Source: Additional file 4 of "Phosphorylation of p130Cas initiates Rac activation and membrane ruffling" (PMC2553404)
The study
The authors work with cultured mouse embryonic fibroblasts and other cell lines. They use an engineered pairing of a tyrosine kinase with one chosen substrate to ask what phosphorylation of that substrate does in the cell. The main substrate is p130Cas, an adaptor protein found at focal adhesions and implicated in cell migration.

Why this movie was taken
It is the loss-of-function part of the live imaging. The cell is a mouse embryonic fibroblast lacking p130Cas (Cas-/-), transfected with GFP-actin (green, marks actin); fibroblasts from wild-type littermates were filmed separately for comparison. Single panel, one cell, in regular growth medium at 37°C, on a confocal microscope 24 h after transfection. According to the methods, five to six Z-slices, each about 0.6 µm thick, were imaged for about 20 min per cell and then combined. The movie has 50 frames; the exact frame interval is not given, and no clock or scale bar is visible in the frames seen.

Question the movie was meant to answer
How do the cell edge and the actin structures behave over time in a fibroblast without p130Cas?

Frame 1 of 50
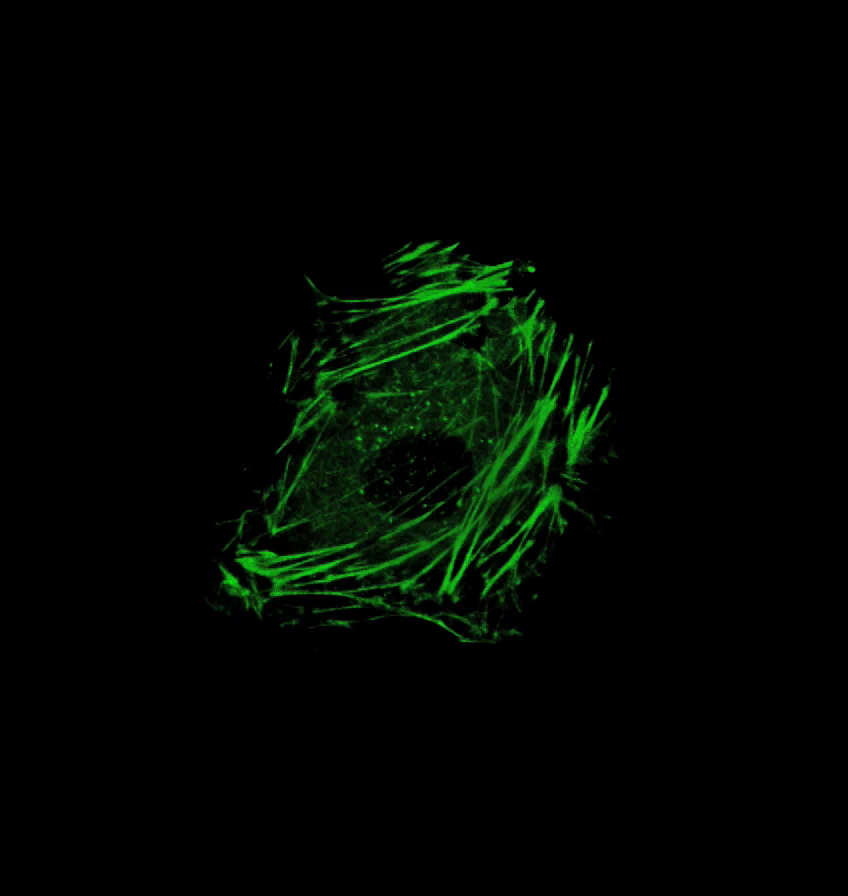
This fibroblast is spread flat and held under tension, with most of its visible actin in contractile bundles and little in protrusive sheets. In fibroblasts generally, myosin II pulls on stress fibres anchored through integrin focal adhesions, while Arp2/3-driven actin polymerisation pushes out lamellipodia at the edge. p130Cas normally helps link the two: Src-family kinases phosphorylate it at adhesions, it binds Crk, and Crk with DOCK180 activates Rac, which promotes protrusion. This cell has no p130Cas, so the movie asks how its edge and bundles behave without that adaptor.

GFP-actin marks thick stress fibres that skirt the nucleus, the dark oval, and run along the cell's flanks, with only thin fibres crossing the nuclear region. Many bundles end in broad, bright tips near the periphery, and shorter spikes lie outside them; these probably mark focal adhesions, though no adhesion protein is labelled. Along one margin a bundle bows inward between its end points, as expected of an edge under tension. Actin puncta near the nucleus may be endocytic or vesicle-associated. No continuous actin-rich lamellipodial band borders the cell, although a thin, dim sheet could be missed. One frame cannot show whether the edge is stable, advancing or retracting, nor tie this architecture to the loss of Cas.

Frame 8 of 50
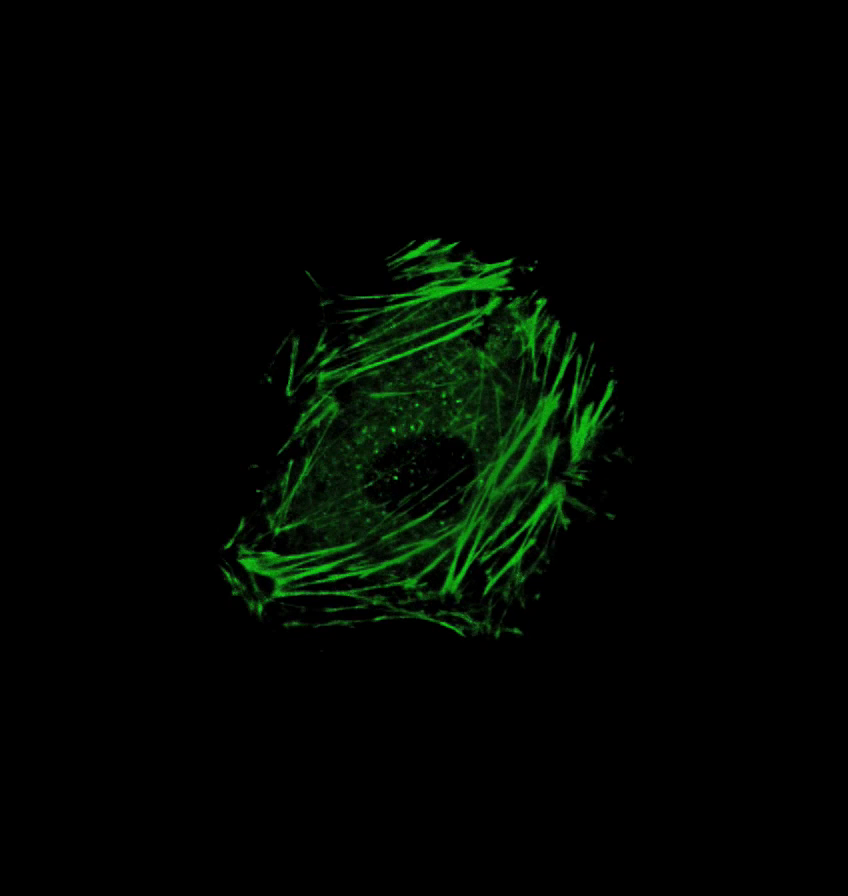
The cell keeps its contractile frame nearly fixed while actin turns over at a few points on its edge. The main stress fibres on both flanks keep their layout and end points, so their anchors are probably holding under steady tension, even though filaments inside a bundle can exchange subunits without changing its outline.

Remodelling is clearest at the tapered corner where the basal flank bundles converge. There, the broad actin patch outside the bundle tips thins within the first few frames into narrow strands, and a fine side process is lost. This suggests local actin disassembly with slight withdrawal, perhaps as small adhesions release. Along the neighbouring basal margin, dim outer segments join into a more continuous arc, while the bowed bundle just inside them is at most slightly weaker, so a second load-bearing strand may be forming along this edge.

Perinuclear puncta rearrange from frame to frame, consistent with mobile or short-lived structures. On the opposite side, bundle tips shift outward only slightly, and no lamellipodial sheet forms. Without the wild-type comparison, this quiet edge cannot be attributed to Cas loss.

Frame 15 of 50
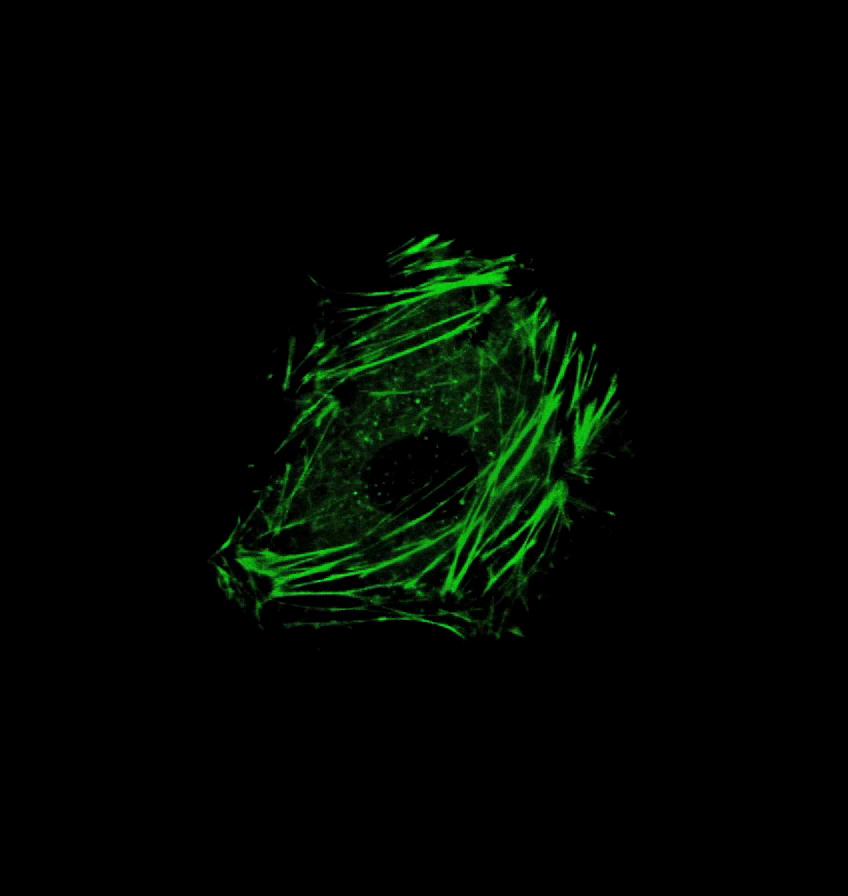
The cell is now pushing out slightly at its tapered corner while the rest of its contractile frame stays anchored. Late in this interval, thin actin strands beyond the basal bundle tips extend outward and meet in a small point, while the thick bundles behind them hardly move. This is probably local polymerisation of bundled filaments, perhaps with new small adhesions. It also means the earlier thinning there was part of back-and-forth remodelling, not the start of a sustained retraction.

Along the flank above this corner, an inner stress fibre dims and a faint strand appears nearer the margin, so the cell may be shifting load outward. Farther along, one arm of a V-shaped pair of peripheral strands disappears, and a fine process becomes visibly continuous with a neighbouring stress fibre.

On the opposite side, bundle tips move outward only marginally. Without Cas, this cell can still extend its edge locally, but no broad lamellipodium is visible.

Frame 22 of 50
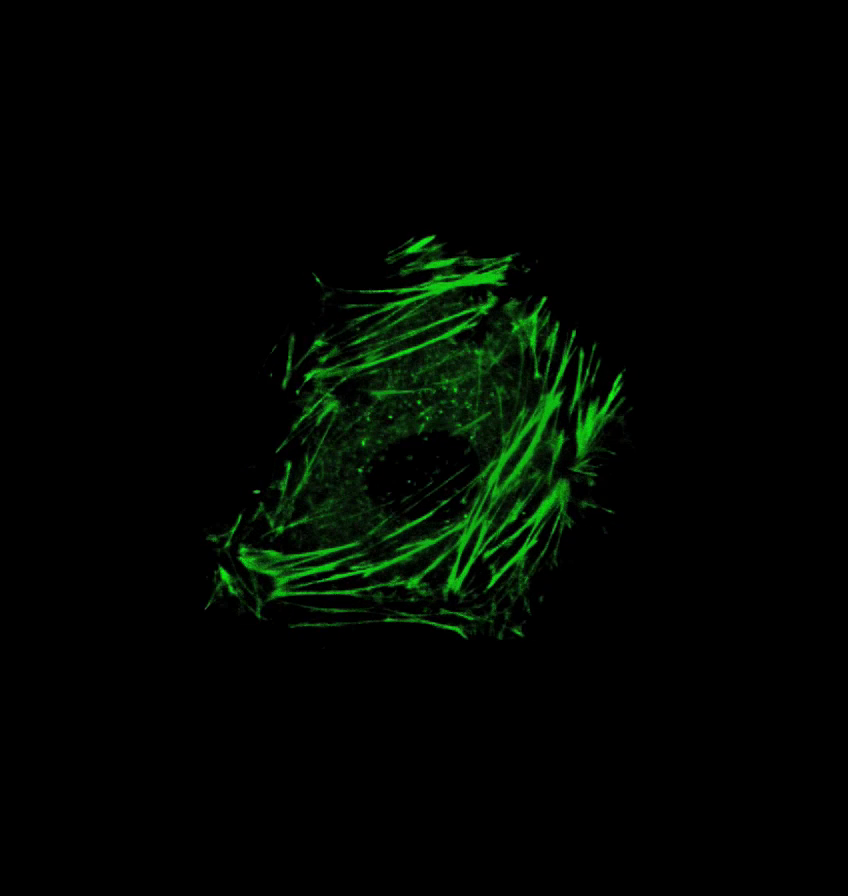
The tapered corner goes through a quick cycle of withdrawal, actin build-up and renewed protrusion, while the main stress fibres behind it stay in place. The small point formed earlier has pulled back by frame 19, so that extension was not stabilised. Actin then gathers in a jagged patch outside the basal bundle tips, peaking around frame 20. Over the next two frames the patch shrinks to a compact streak, and thin spikes reach outward from it and from the neighbouring strand. A brief burst of branched assembly, perhaps a small ruffle, followed by filopodium-like bundling would fit, but so would actin compacted by the withdrawal.

On the opposite side, a peripheral bundle tip advances slightly and the short spikes between the converging bundles become longer and clearer, probably through slow growth at anchored ends. Without Cas, this cell still assembles protrusive actin, but in local bursts that have not yet produced sustained, broad advance. Whether wild-type cells do better needs the comparison movies.

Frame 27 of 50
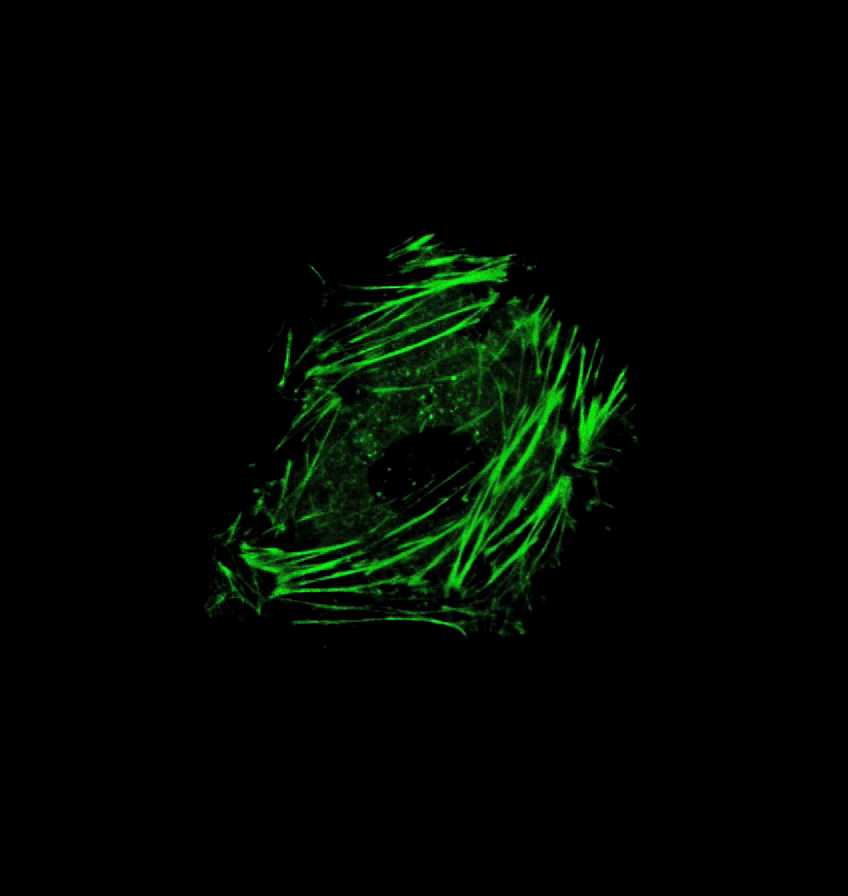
The tapered corner turns over its actin again, while the main stress fibres and their end points hold. The outward spike from the last burst lengthens sharply at frame 23, then withdraws within one frame to a short, dim stub, so this protrusion also failed to stabilise. Such speed fits a filopodium-like bundle that grew without a lasting adhesion at its tip, though no adhesion marker is present. The compact streak beside it then thins into strands, and by frames 26–27 a dimmer, lacy patch of actin fills the outer corner around the stub. The bundled filaments have probably disassembled as a looser network grew nearby, perhaps a small ruffle, though GFP-actin cannot identify the nucleator.

Across the cell, a fan of peripheral bundles edges outward by a small amount and fine spikes near the notch between bundles rearrange, consistent with slow growth at anchored ends. Small actin clumps also appear along the concave flank above the corner. Perinuclear puncta keep changing without a clear direction. Halfway through the movie, this Cas-null cell still turns over edge actin locally without building a broad, persistent lamellipodium.

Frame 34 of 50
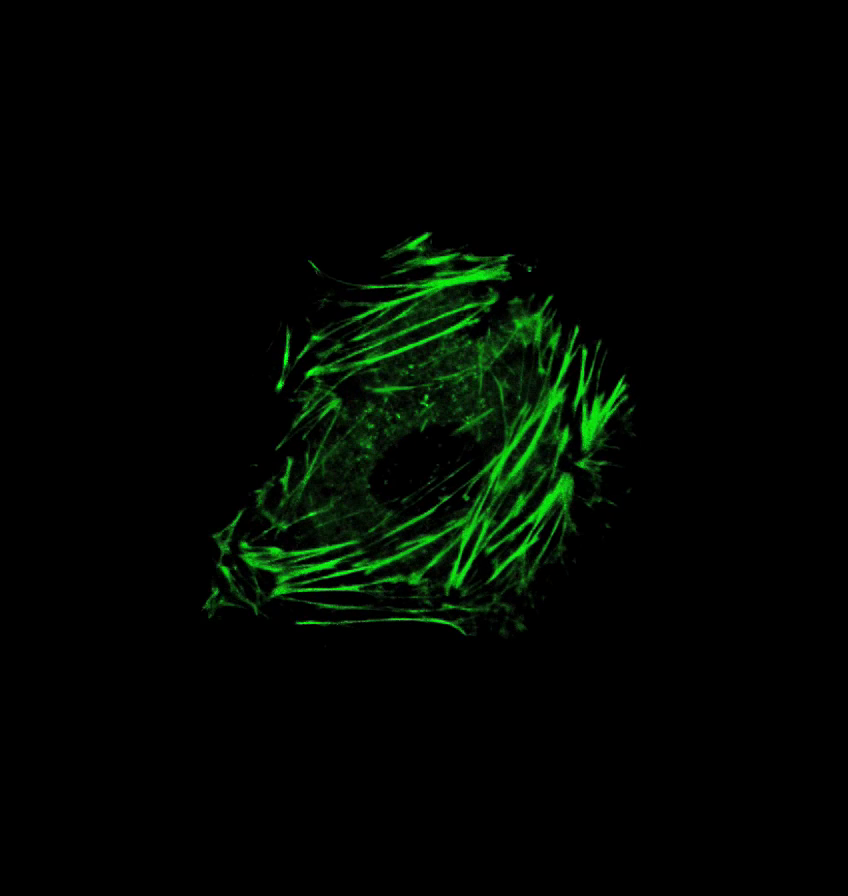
The tapered corner rebuilds its loose actin into a more coherent set of strands, while the stress fibres behind it stay anchored. By frame 29 actin brightens on the side of the corner nearest the concave margin, and from frame 31 an angular, branched strand links this site to the outer region and persists to frame 34. The lacy outer patch condenses into a small spiky tuft but gains almost no ground. Crosslinking or myosin II probably gathers the network into bundles, perhaps between small adhesions, though neither is labelled.

Along the concave margin, scattered clumps give way to a curved strand. At the far end of that flank, the fine process again joins its neighbouring stress fibre through a continuous arc, which suggests a strand reinforced under tension. The opposite fan of bundles no longer edges outward, and its longest tip looks slightly shorter. This Cas-null cell is reorganising its edge more than advancing it.

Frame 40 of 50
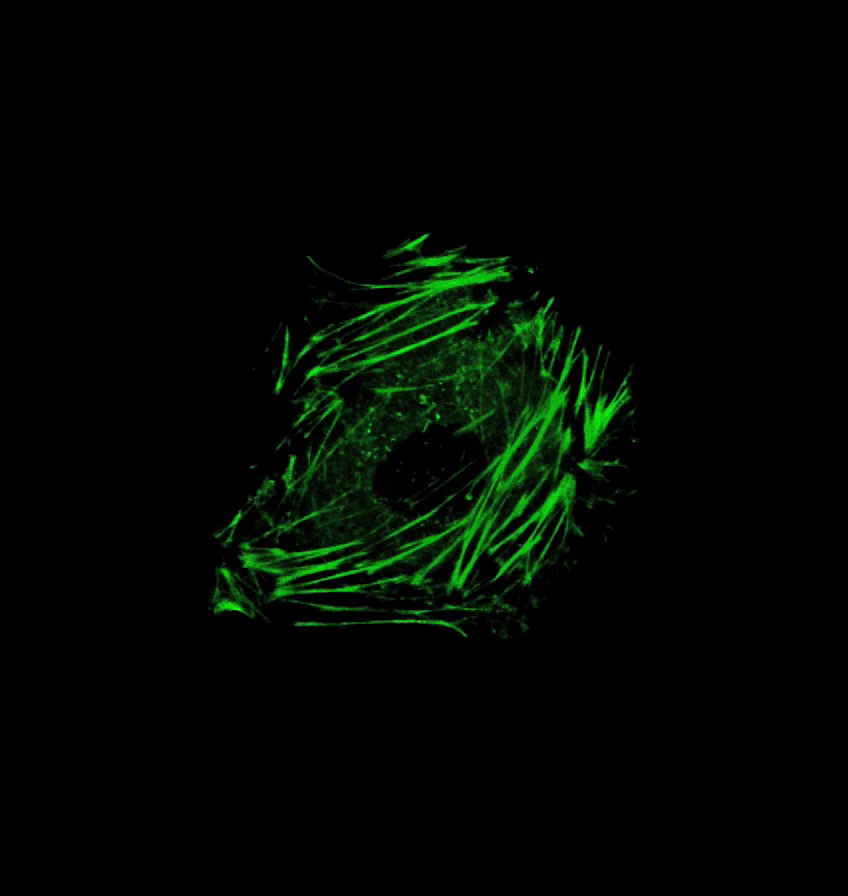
The tapered corner dismantles the strand it had just built and gathers actin at its outer tip, while the stress fibres behind it stay anchored. The angular, branched strand thins from frame 35, and by frames 36–37 its link to the outer region is gone, so any reinforcement there was brief. The spiky tuft becomes a small triangle of strands, then brightens abruptly at frame 39 and forms a compact, inward-bowed band by frame 40, slightly behind its earlier limit. Contraction between small adhesions would fit this shape, but so would a local assembly burst during withdrawal.

Along the concave margin, the curved strand breaks up into lacy clumps. Across the cell, a thin spike at the fan's edge extends slightly and those at the notch look more bundled, consistent with slow growth at anchored ends. Thick bundles dim together at frame 40 without changing layout, so a focus shift is likelier than disassembly. This Cas-null cell still cycles edge actin without net advance.

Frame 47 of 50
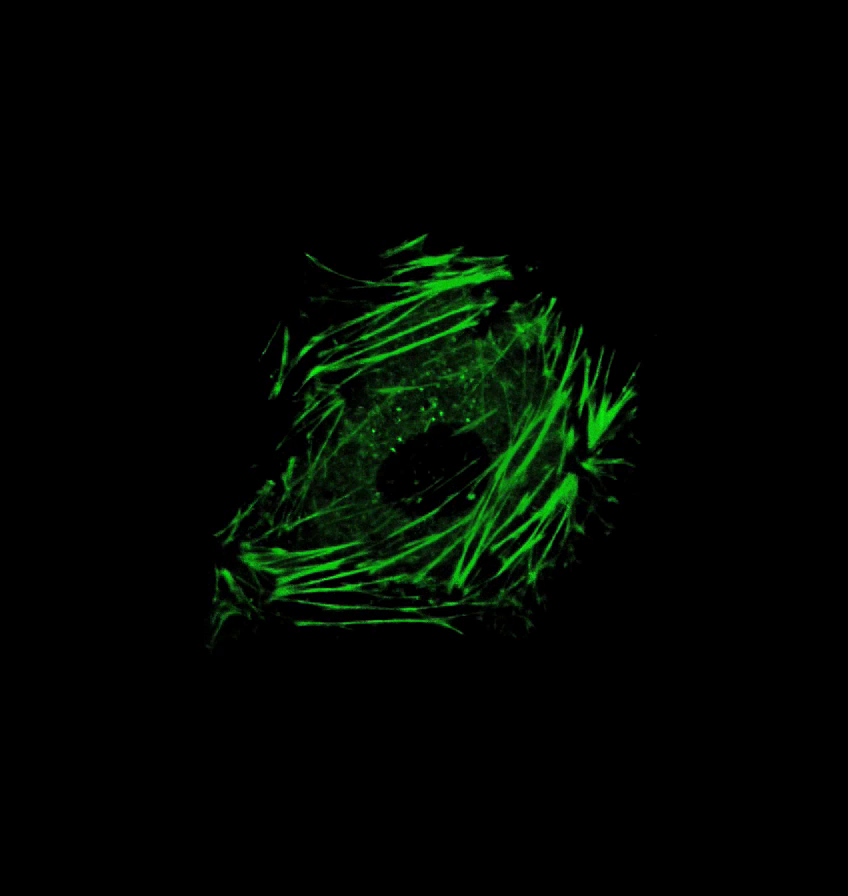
The tapered corner re-extends in steps, turning its compact actin band into a thin outward process while the stress fibres behind it stay anchored. The band breaks up by frame 41, and a narrow strand reaches beyond it at frames 42–43. At frame 44 the strand pulls back almost to the old limit, then a longer one grows from the same site at frame 45. By frame 47 this has dimmed and branched, leaving a faint tip well outside the former band. Repeated extension and withdrawal fits filament growth with weak attachment at the tip, and the band at frame 40 was another brief state in the corner's cycle.

Across the cell, the fan tips advance by roughly 1–2% of the cell's width as a thin spike grows beyond the main bundles, and a notch spike lengthens too. The nucleus and the thin fibres crossing it shift the same way by about 1%, more than the corner's anchors do, so the cell interior is moving toward the fan. Along the concave flank above the corner, lacy clumps resolve into thinner strands. The thick bundles partly regain brightness at frames 45–46 with their layout kept, then dim a little again, which favours focus over disassembly. This Cas-null cell extends narrow processes but still shows no broad lamellipodium.

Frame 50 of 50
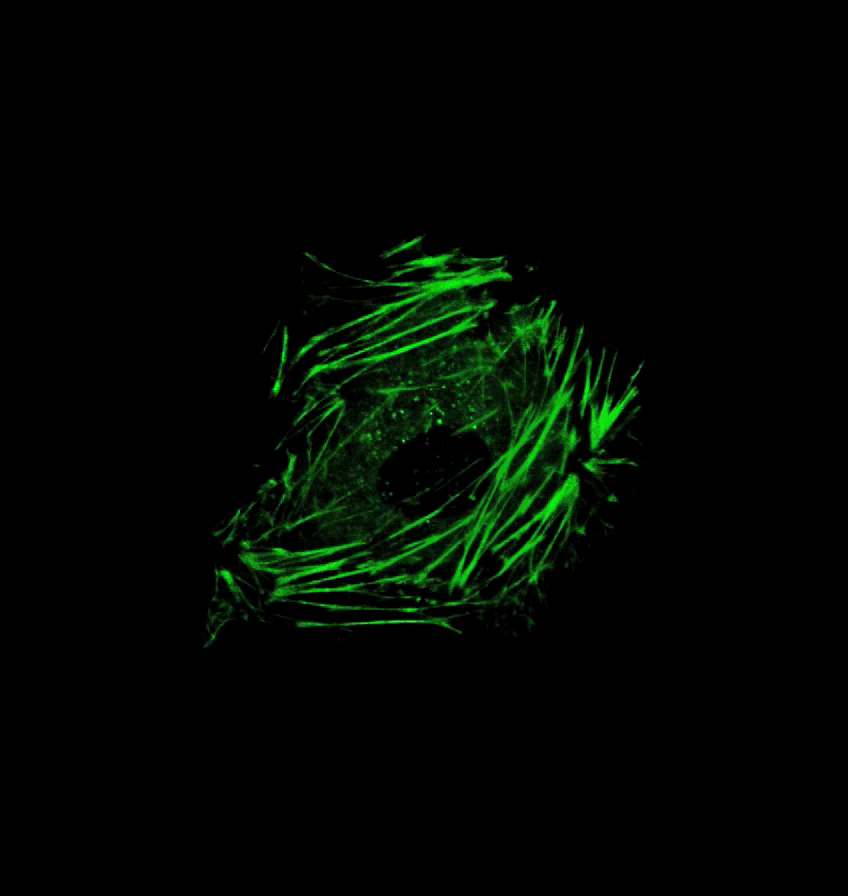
The tapered corner still has an outward process when filming ends, but it is again unsteady. The process breaks into short bright pieces and loses a little reach at frames 48–49, then at frame 50 extends to about its earlier limit or just past it, as the branched strands at its base loosen into dim, lacy pieces. Filaments are probably growing or bundling at the tip while older ones behind it disassemble. Filming stops too soon to tell whether this process stabilises.

On the opposite side, the fan's longest spike lengthens and the bundles behind it shift outward, so the slow advance there continues to the end. Perinuclear puncta keep rearranging.

Over the whole movie, this Cas-null cell keeps the arrangement of its stress fibres and the anchors at its tapered corner, turns over actin there in local, mostly transient bursts, and moves the opposite fan steadily outward, without a visible broad lamellipodium. Weak Cas–Crk–Rac signalling could explain the missing lamellipodium, but so could high myosin tension, strong adhesion or variation between cells. Cas-null fibroblasts also turn over adhesions more slowly than those given Cas back [PMC2956669], which would fit the lasting frame.

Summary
This Cas-null fibroblast holds its shape with stress fibres, probably pulled by myosin II against adhesions (neither labelled), and remodels actin mainly at its edge. At the tapered corner, actin cycles between points, patches, loose networks and bundles. A point forms by frame 15 and is lost by 19, a patch peaks at 20, a spike shoots out at 23 and withdraws by 24, and a compact band forms at 40. A longer process appears at 42, pulls back at 44, regrows at 45 and is still present, though unsteady, at 50. The thick bundle ends behind it move by only about 1% of the cell's width.

The opposite fan of bundles advances through most of the movie, its tips gaining about 7–8% of the cell's width, or about 6–7% relative to the corner anchors. The nucleus shifts the same way by about 2%, mostly after frame 34. Because the corner anchors move so little, stage drift alone cannot explain this. If the 50 frames span about 20 min, one frame is roughly 25 s.

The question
Partly answered. Without p130Cas, this cell keeps an organised stress-fibre frame and still assembles actin at its edge, in two ways: short-lived protrusion and withdrawal at the tapered corner (frames 15–24, 27, 40–50), and slow, spike-led advance at the opposite fan (compare frames 1, 27 and 50). No broad lamellipodium is visible, although a thin, dim sheet could be missed. The wild-type littermate filmed for comparison shows thin, curved, ruffle-like sheets along several edges. Its actin-defined outline grows by about 23–25%, against 5–9% here. That contrast fits a role for Cas in protrusion, and Cas-null fibroblasts given Cas back protrude faster and assemble more leading-edge actin [PMC2956669]. One cell of each kind, differing in shape, cannot show that Cas loss is the cause; that needs many cells and Cas re-expression.

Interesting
First, both the outer tips and inner ends of the fan bundles move outward (frames 1–50). Their adhesions may be sliding or renewing at the outer end while disassembling behind. In Cas-null cells, long-lived adhesions with repeated, incomplete disassembly often slide [PMC2956669]. The movement is clear, the mechanism a guess; filming paxillin with GFP-actin, with photobleached marks on the bundles, would test it.

Second, the nucleus and the thin fibres crossing it move toward the fan mainly in the last third, whereas the fan is already advancing by frame 15. The fibres may carry the nucleus once tension has built up, or general stretching may reach it late. I am fairly sure of the shift, not its cause; disrupting nesprin–SUN links or cutting the fibres by laser would separate these.

Third, dim segments along the basal margin at frame 1 form a mostly continuous strand by frame 15, which persists, brightens and looks straighter by 40–50. At the far end of the flank above the corner, a fine process likewise joins its neighbouring stress fibre and forms a lasting arc by 47–50. These may be new stress fibres maturing under tension. I am moderately confident, as focus may contribute; labelling myosin II, then measuring recoil after laser cutting, would test it.

